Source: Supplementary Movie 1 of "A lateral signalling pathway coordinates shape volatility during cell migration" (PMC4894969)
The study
The authors use cultured human MDA-MB-231 breast cancer cells, stimulated with conditioned medium from fibroblasts, and test what the planar cell polarity protein Prickle1 (Pk1), its partner proteins and the ubiquitin ligase Smurf2 do in cell shape and movement, by silencing them with siRNA.

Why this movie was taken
It is the control for a set of movies of the actin network in which individual genes are silenced. The cells stably express YFP-actin (shown in green; the only channel) and were transfected with a non-targeting control siRNA. Three days later they were given active conditioned medium (ACM), which is medium from mouse L fibroblasts that contains exosomes and is used to stimulate migration. Filming began 4 h after ACM was added. Single panel, spinning-disc confocal, 70 frames, one every 6 s, about 7 min in all. No clock or scale bar is visible in the frames supplied, and the scale of the movie is not stated.

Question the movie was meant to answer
How do the actin network and the cell edge behave over time around the periphery of an ACM-stimulated control cell?

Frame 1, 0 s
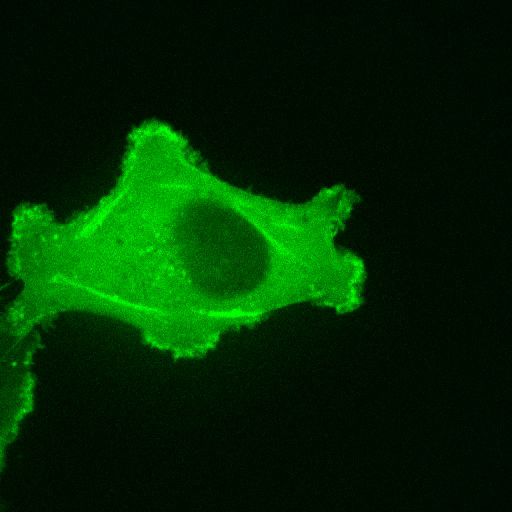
This breast cancer cell moves by dividing its actin between protrusion and contraction. At the edge, Rac and the Arp2/3 complex normally drive growth of branched filaments that push the membrane out as lamellipodia, while further in, Rho and myosin II tension bundles that hold the edge back and haul the cell body. A migrating cell has to bias these activities in space. In ACM-stimulated breast cancer cells, Prickle sits at the non-protrusive cortex, where ARHGAP21/23 restrict RhoA (PMC6541620). Pk1, its partners and Smurf2 are all present here, so this cell sets the baseline for ACM-stimulated behaviour.

After 4 h in ACM the cell is spread and multipolar, with no single front. YFP-actin, which reports both filaments and free monomer, is concentrated in narrow, ragged rims on about five separate lobes, including a pair at the end nearer the nucleus; these are probably active lamellipodia, though one frame cannot show whether they are advancing. Between them the edge is mostly concave and smooth, but small ragged patches lie below the nucleus and on the shoulder of the long-side lobe, so protrusion is not confined to the lobes. Straight bundles run along or just inside the edge and beside the nucleus, as expected of stress fibres under tension. The diffuse cytoplasmic signal is probably largely unpolymerised actin, and the nucleus holds much less. At the end opposite the paired lobes, the cell meets or overlaps a neighbour, whose contact could locally influence protrusion.

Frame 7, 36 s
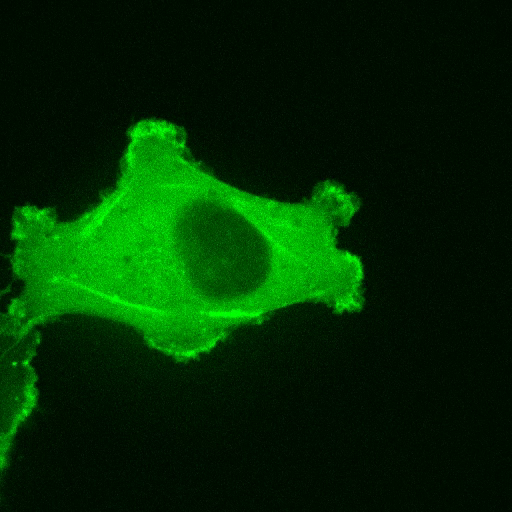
The cell keeps rebuilding actin at its lobes while its contractile frame stays put, so the rims are active but win almost no ground. The upper of the paired lobes shows it best: its ragged flap narrows into a hooked, actin-rich rim by about 12-18 s, then widens by 36 s into a rounded lobe filled with looped, folded actin. The lobe on the nearby long side and the one beside the neighbour develop similar loops, while the rim on the opposite side becomes a smoother, more continuous arc.

This fits the earlier lamellipodia reading, but as ruffling rather than steady advance. Branched filaments probably assemble at the membrane while the dense actin slides inward behind it, already traceable in the upper paired and long-side lobes. Sheets that fail to adhere and fold back, or a network pushed rearward by its own growth, would both do this and cancel the advance. The main stress fibres barely move, suggesting stable anchorage and tension between lobes. Small bright spots beside the nucleus fade, perhaps by disassembly or a slight focus change.

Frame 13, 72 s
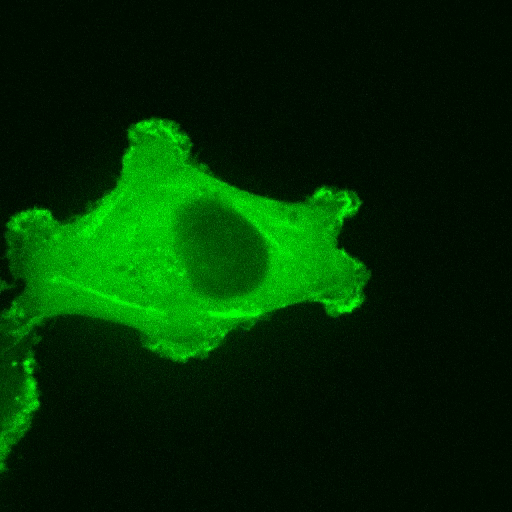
The lobes keep cycling between unfolded and compact actin, out of step with one another, so the cell still has no dominant front. The upper paired lobe, rounded and looped at 36 s, gathers its actin by 54 s into a dense hooked rim like the one at 12-18 s. A return to that form after about 40 s suggests repeated ruffle growth and collapse, though one repeat does not set a period. Meanwhile its partner edges outward at the tip, and a small actin-lined ruffle occupies the cleft between the pair, so even this concave edge can protrude. The rim on the opposite long side goes from continuous arc to ragged band. Local Rac-Arp2/3 activity and adhesion probably govern each lobe separately.

The lobe above the neighbour contact first draws back, until about 54 s, then spreads a dim, smooth-edged sheet at 66-72 s. Its low signal suggests a thin new lamellipodium with little cytoplasm.

Most stress fibres hold position, consistent with a stable tensile frame, although the bundle on the shoulder is already weaker. Bright spots beside the nucleus return, so their earlier fading was not lasting disassembly; moving actin-associated vesicles or focus shifts could explain both.

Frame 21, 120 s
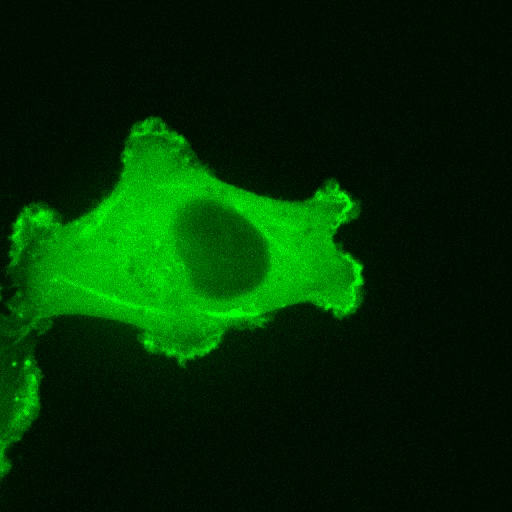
The cell keeps spending actin on local ruffles that reverse within a minute or so, so gains are lost again and the body stays put. The upper paired lobe pushes a rounded flap outward by 90-96 s, then folds back and by 114 s has gathered its actin into the hooked rim again. That is its third appearance, after gaps of roughly 40 and 60 s, so the cycle recurs without a strict period; by 120 s a fainter sheet lies outside the rim, probably fresh assembly. Its partner goes from actin packed at one corner (90-102 s) to a dense, continuous band along an edge that has slipped slightly back. Compaction during retreat suggests folding, contractile gathering or rearward transport of the network, rather than productive pushing. The ruffle in the cleft is withdrawn by about 84-90 s.

The lobe above the neighbour keeps advancing until about 80-100 s as a thin, dim sheet, then builds a dense rim along it and gives back part of the gain by 120 s.

A small fringe grows beside the short bundle below the nucleus, largest at about 96 s, so the edge there is not fully suppressed. That bundle holds, while the one along the opposite nuclear flank fades, through partial disassembly or a focus shift.

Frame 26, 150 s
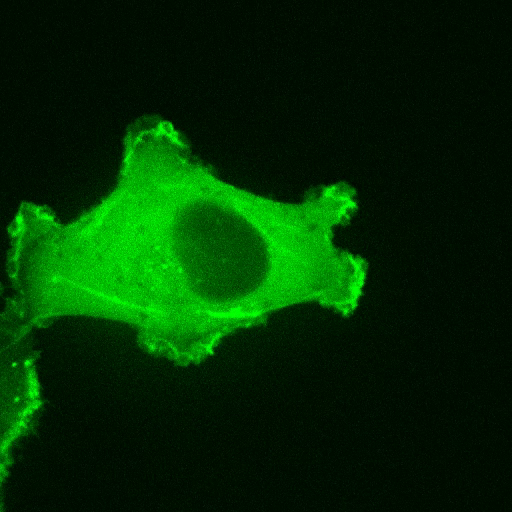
The cell keeps recycling its lamellipodia, apparently starting a new sheet beyond actin it has already gathered. In the upper paired lobe, the faint sheet outside the hooked rim widens into a rounded flap by 126-132 s, leaving the dense arc inside it. That supports fresh assembly. By 138-144 s actin is again packed along the margin, about 30 s after the last compaction, and it loosens by 150 s. The cycle therefore recurs at irregular intervals.

The partner lobe follows a similar course: its dense band first lies behind a fainter margin, then actin concentrates along a rebuilt edge. By 150 s the long-side lobe also has a dense arc behind a faint sheet. These arcs do not wait in place. In the long-side lobe they slide inward at roughly a quarter of a nuclear length per minute and dim as they go, as expected of ruffles travelling rearward or network carried by retrograde flow.

The lobe above the neighbour draws its loops into one long, continuous rim by 132-138 s, with a thin dim zone behind it. The fringe below the nucleus flattens, while both main bundles keep their positions, so tension probably still limits lasting advance.

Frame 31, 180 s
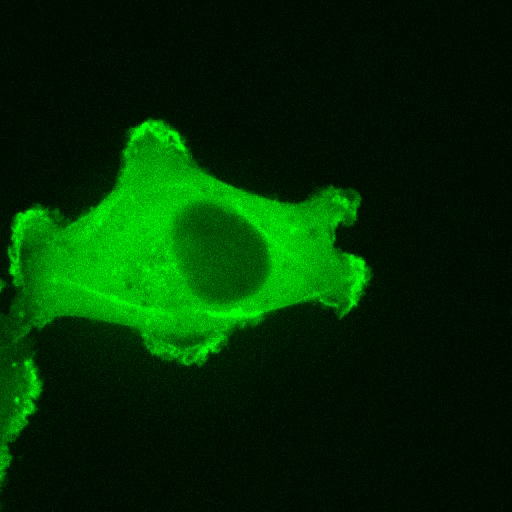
The cell's long-side lobe now completes a full ruffle cycle, confirming that the faint sheet seen at 150 s was a new protrusion. The sheet keeps pushing outward until about 162 s, its furthest reach so far, while the older dense arc shrinks to a knot at one corner. The sheet then creases, and by 174-180 s actin fills a bright, compact rim well behind the furthest point reached. Growth followed by folding or contractile gathering would explain this sequence, and the continued inward drift of dense actin in this lobe shows that rearward transport contributes.

The upper paired lobe compacts again at 162-168 s, then loosens. Its partner keeps its tip slightly advanced. A thin actin rim also forms in the cleft between them by about 168 s, so this concave edge can still assemble actin.

In the lobe beside the short bundle, a dim strip deepens behind the dense rim, probably a thin lamella containing less cytoplasm. The nuclear outline widens slightly over the same period, so a small upward focus shift may exaggerate it. Both main bundles and the nucleus hold position, so the cell body has still not followed any lobe.

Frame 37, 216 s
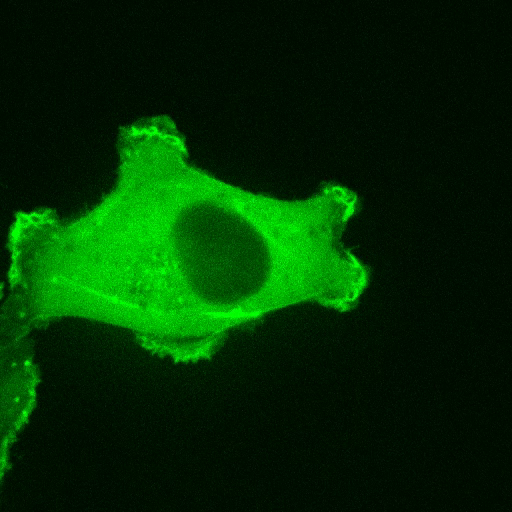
The cell now puts new membrane into the cleft between its paired lobes, further than the small ruffle that appeared there at 36-72 s. From about 198-204 s a faint, thin sheet spreads from the upper lobe's inner flank, and by 216 s it makes the cleft shallower, with fine spikes where it meets the partner. The rim formed there at 168 s had faded by about 192 s, so this is a fresh start. Its low signal suggests a thin, newly formed lamellipodium, though a sheet settling into focus is possible.

The long-side lobe repeats its cycle: loops open, actin gathers into an arc by 204-210 s, and a faint sheet then emerges beyond it. It last looked this way at 150 s, about a minute ago. The upper paired lobe compacts again, while its partner's lower tip pulls back, so that lobe adds no further ground.

The dim strip behind the lower rim persists, consistent with a lasting thin lamella. The long bundle's nuclear end fades, but the short bundle and nucleus hold.

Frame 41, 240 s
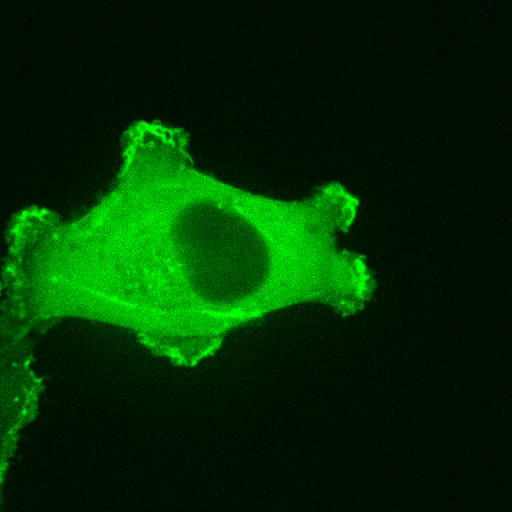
The cell withdraws the small protrusion it had made in the cleft between the paired lobes, while the partner lobe below takes new ground. The cleft's spikes are gone by 228 s and its edge becomes smooth and slightly deeper, so that protrusion was brief. It probably failed to adhere, or tension across the cleft pulled it back.

The partner lobe reverses its earlier pause: a faint sheet grows beyond its dense arc at 222-228 s, the arc breaks up, and by 240 s actin is packed again slightly further out. This time, at least, growth outpaced folding. The long-side lobe does the opposite, its sheet filling with loops and meshwork from 222 s and ending slightly behind where it began.

The lobe above the neighbour loosens into a broader, patchy flap that edges outward. The lower lobe's ragged brush becomes a thinner rim with a pointed, slightly advanced tip. The nucleus and main bundles stay put, so these gains remain local.

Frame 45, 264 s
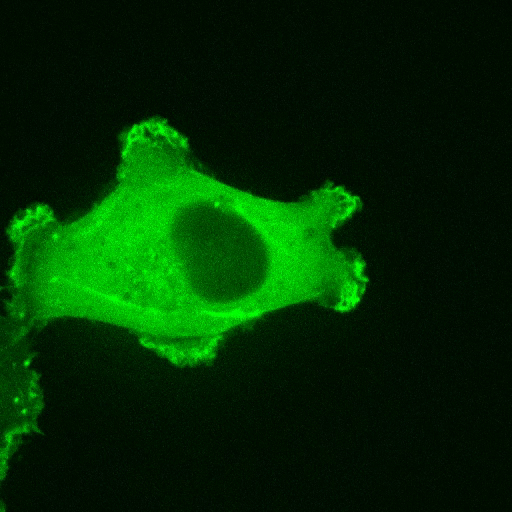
The cell gives back the ground its partner lobe had just won, so growth outpaced loss there only briefly. Within 6 s, by 246 s, the lobe's ragged margin draws back into a dense, continuous band. The edge then holds near this position while the band opens from its upper end into loops that spread inward, with actin left densest at the lower end by 264 s. A fast retreat followed by slower inward spread suggests that a poorly adhered sheet folded or was pulled in, and that its network was then carried rearward as it was reworked.

The upper paired lobe is in the opposite phase: a faint sheet emerges beyond its hooked rim at 246-252 s and fills with looped actin by 258-264 s, extending slightly. The cleft between the pair deepens a little, back to where it lay before its last sheet, consistent with continued tension there.

The lobe above the neighbour reverses its earlier spread, drawing its patchy flap into a tighter crescent. The lower lobe's thin rim thickens into meshwork without advancing. The nucleus and both main bundles stay put.

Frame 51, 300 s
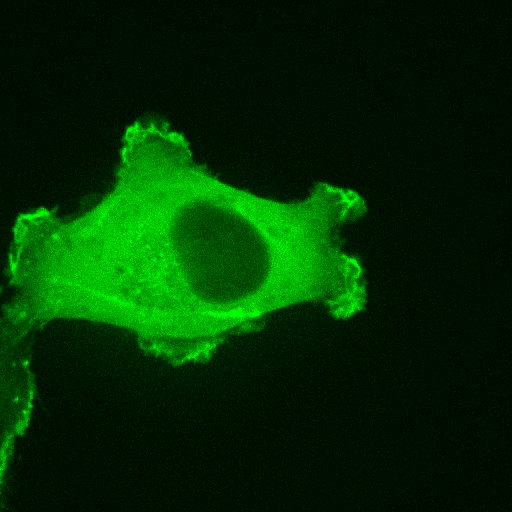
The cell restarts small protrusions along edges between its lobes, while the established lobes keep ruffling. A faint, ragged sheet begins to fill the cleft between the paired lobes at about 288 s and widens by 294-300 s, some 80 s after the last sheet there, so withdrawal did not silence that edge. The fringe beside the short bundle also grows again into a small flap, and a ruffle on the long-side lobe's inner flank swells at 282-288 s, then shrinks. Tension therefore probably limits how long these protrusions last more than whether they start.

The long-side lobe itself pushes out a faint rounded sheet by 276-282 s, but by 288 s its tip has drawn back behind a dense rim.

The partner lobe's actin closes into a ring at 270-276 s, then stretches into a longer loop as its lower corner edges outward. The ring could be a folding ruffle or a macropinocytic cup; uptake is not shown. The upper lobe gathers into a kinked bundle by 288 s, with a faint sheet beyond it by 300 s.

The neighbour pulls in its ragged free edge to a smoother, actin-rich margin. In our cell, the nucleus and main bundles hold.

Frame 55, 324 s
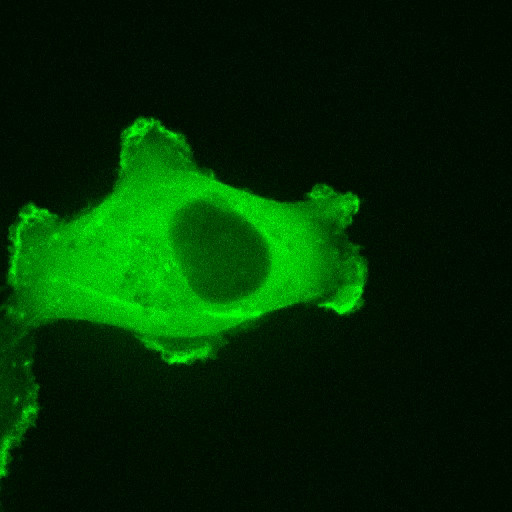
The cell keeps filling the cleft between its paired lobes, while other recent outgrowths are withdrawn. The faint sheet begun there at about 288 s has not retreated; spiky actin from the partner lobe's upper flank joins it from about 312 s, and by 324 s the cleft is shallower than in any earlier frame. The flap beside the short bundle lasts until about 312 s, then shrinks to a thin fringe by 318-324 s, so there again initiation succeeds but persistence does not, probably because adhesion is weak.

The partner lobe's lower corner pushes out until 312 s and draws back by 324 s. Its loop stays closed at 306 s, then fades as actin shifts to the outer and lower margins. No distinct vesicle is seen moving inward, which slightly favours a folded ruffle over a macropinocytic cup, although a cup could also shed its actin or leave focus.

Behind the cleft sheet a dim zone opens, as thick cytoplasm draws back or the plane of focus rises. The upper lobe loses its outer sheet by 312 s, and its actin splits into two separate tufts, suggesting that assembly and folding vary even within one lobe. The lower lobe compacts its meshwork into a dense rim. The neighbour's edge turns ragged and edges outward again. The nucleus and main bundles hold.

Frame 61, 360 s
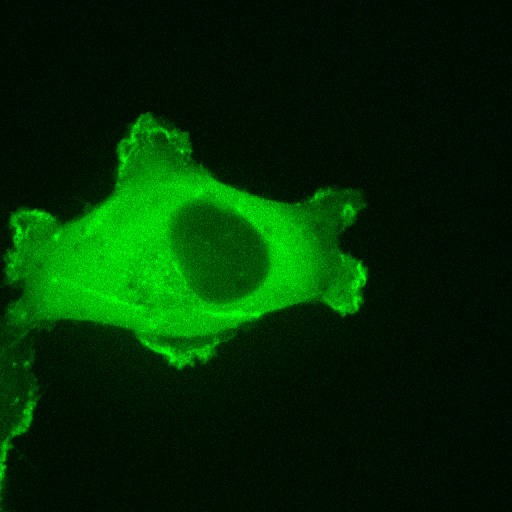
The cell withdraws the sheet it had put into the cleft between the paired lobes. The sheet spans most of the cleft at 330 s, its furthest reach, then pulls back, and by 360 s the edge is smooth and deeply concave. Like the smaller protrusions at 36-72 s and 204-228 s, it has failed to last. Because assembly keeps restarting there, weak adhesion or tension across the cleft remains the likely limit.

The upper lobe meanwhile gathers actin into a bright hook at its tip by 336-342 s. The hook slides a short way inward and shrinks to a small ring that stalls by 354-360 s, while a faint sheet grows past it. Inward transport that slows, with new growth beyond it, fits this sequence; the ring could be a folded ruffle or a small macropinocytic cup.

Behind both paired lobes the dim zone widens as the bright, thick cytoplasm retreats toward the nucleus, although the footprint hardly changes. The lamella may be thinning, or focus may be rising.

The partner lobe spreads its corner actin into a broad meshwork, then concentrates it at the outer margin without advancing. The long-side lobe again extends a faint sheet beyond its dense arc, and the lower lobe's rim turns ragged and edges outward. The nucleus and short bundle hold position.

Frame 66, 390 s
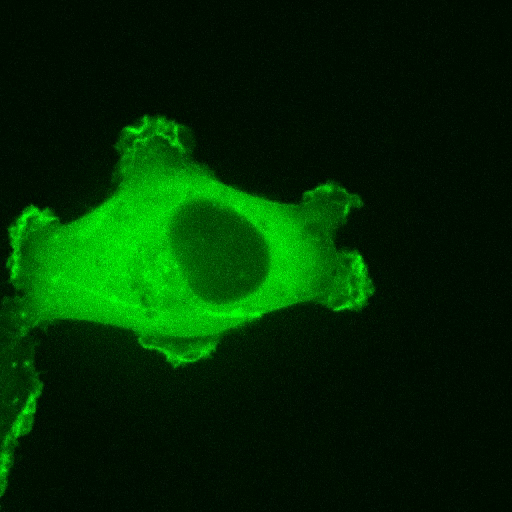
The cell redirects protrusion within its upper paired lobe, so even a single lobe has no fixed leading point. The small ring near the tip loses its outline by 366 s and becomes a tuft, then a short streak at 372 s. With no vesicle seen moving inward, a folded ruffle now looks likelier than a macropinocytic cup. A faint sheet grows from the outer flank, away from the cleft, at 372-378 s and rounds up by 384 s. Actin lines its margin by 390 s while the tip has drawn back slightly, so assembly has probably shifted sideways.

The partner lobe opens its dense rim into looped meshwork and gains a little ground. The long-side lobe gathers actin into a bright arc by 378-384 s, then extends a faint sheet past one flank. The lobe above the neighbour and the lower lobe both tidy ragged actin into continuous rims without clear advance, and the fringe beside the short bundle withdraws. The cleft stays concave, and the nucleus and short bundle hold.

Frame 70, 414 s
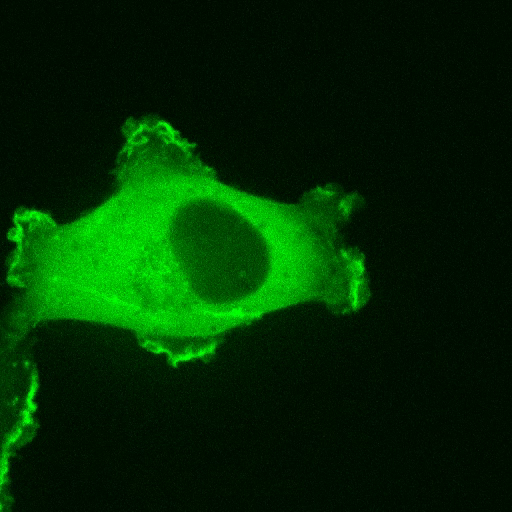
The cell compacts the actin in both paired lobes and then starts new sheets beyond it, so it ends the movie still ruffling in place. The partner lobe's looped meshwork collapses into a dense bar by 402-408 s as its edge slips back, reversing its recent gain. By 414 s the bar lies behind a faint new margin. The upper lobe gathers actin into a knot at its tip, then extends faint sheets past the knot and along its outer flank, while the knot slips inward. This again suggests folding or rearward transport of older actin, followed by fresh assembly.

The long-side lobe fills its flank sheet with actin, and a spiky fringe spreads down the adjoining shoulder, so protrusion can move sideways into smoother edge. The lower lobe thickens its rim without advancing, while the neighbour's margin pulls in.

Across about 7 min, the nucleus and short bundle barely move, but the cell does change inside. The brightly filled cytoplasm covers nearly a fifth less area than early on, leaving dim zones behind most rims, and the bundles have faded, the long one by about two thirds. Thinning lamellae and weaker bundles, or a rising plane of focus, could cause this. This control cell keeps several active, poorly persistent lobes without a dominant front; longer-term migration remains untested here.

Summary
This breast cancer cell drives its edge with local actin assembly at about five lobes, while the edges between them stay mostly concave. Branched filaments, normally made by Rac and Arp2/3, probably push out each thin sheet. The sheet then folds or is gathered into a dense rim, the dense actin slides inward, and new growth starts beyond it. In the upper paired and long-side lobes this inward movement runs at roughly a quarter of a nuclear length per minute, and it is slower in the lower lobe. The upper paired lobe compacted at about 12-18, 54, 114, 138-144 and 162-168 s, among others, so its cycle is irregular. The long-side lobe completed a similar cycle at 150-180 s. Lobes were out of step, and gains usually reversed: the partner lobe advanced by 240 s and drew back by 246 s. The cleft between the pair protruded slightly at 36-72 s, again at 204-228 s, and furthest from 288 to 330 s, withdrawing each time. The nucleus barely moved. The bundles stayed in place but faded, the short one by over a third and the long one by about two thirds, without a fall in total signal.

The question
In this control cell, the peripheral actin network continually assembles, moves inward and reassembles at several separate lobes, so the edge ruffles in place without a dominant front. The sequences at 126-150 s (upper paired lobe), 150-180 s (long-side lobe) and 222-246 s (partner lobe) show this best, and the frames at 0 and 414 s show how little net ground is won: the footprint changes by only a few per cent. In other work on these cells, ACM drives non-directional, random-walk motility (PMC6541620), which a multi-lobed cell without a front would suit. The movie answers the question clearly for edge behaviour in this cell over 7 min. It answers only partly for network mechanics: dense actin visibly travels inward, but ruffles riding rearward cannot be separated from flow of the network, and adhesion is not imaged. One cell, with no unstimulated or silenced comparison here, cannot show what ACM, Pk1 or Smurf2 contributes.

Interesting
A dim zone develops between the thick cell body and the actin-rich rims, first in the lobe above the neighbour at 66-84 s, then in the lower lobe by 180 s, and behind the paired lobes from about 280 s, while the bundles fade. The cell may be thinning its lamellae and relaxing tension. My confidence is low, because the nuclear outline also widens, which would fit focus rising above the substrate; but the dim zones start at different times in different lobes, which a single focus shift would not readily explain. Z-stacks with a membrane marker and labelled myosin II would separate these.

Neighbouring lobes ruffle independently, with dense actin moving inward while new sheets form beyond it. In fibroblasts, actin polymerisation rather than myosin II drives most of the rearward movement of lamellipodial beads, and slipping links to the substrate are thought to let growth push the network back (PMC5299216). Weak adhesion could therefore turn assembly here into inward movement instead of advance. I am confident about the asynchrony and the inward movement, and unsure of the mechanism. Speckle imaging of actin with edge kymographs, plus Arp2/3 or myosin II inhibition, would test it.

The cleft starts protrusions repeatedly but cannot keep them, so adhesion or tension may limit persistence more than assembly does. My confidence is moderate. Imaging paxillin by TIRF, then lowering tension with a ROCK inhibitor, should show whether cleft sheets attach and last longer.

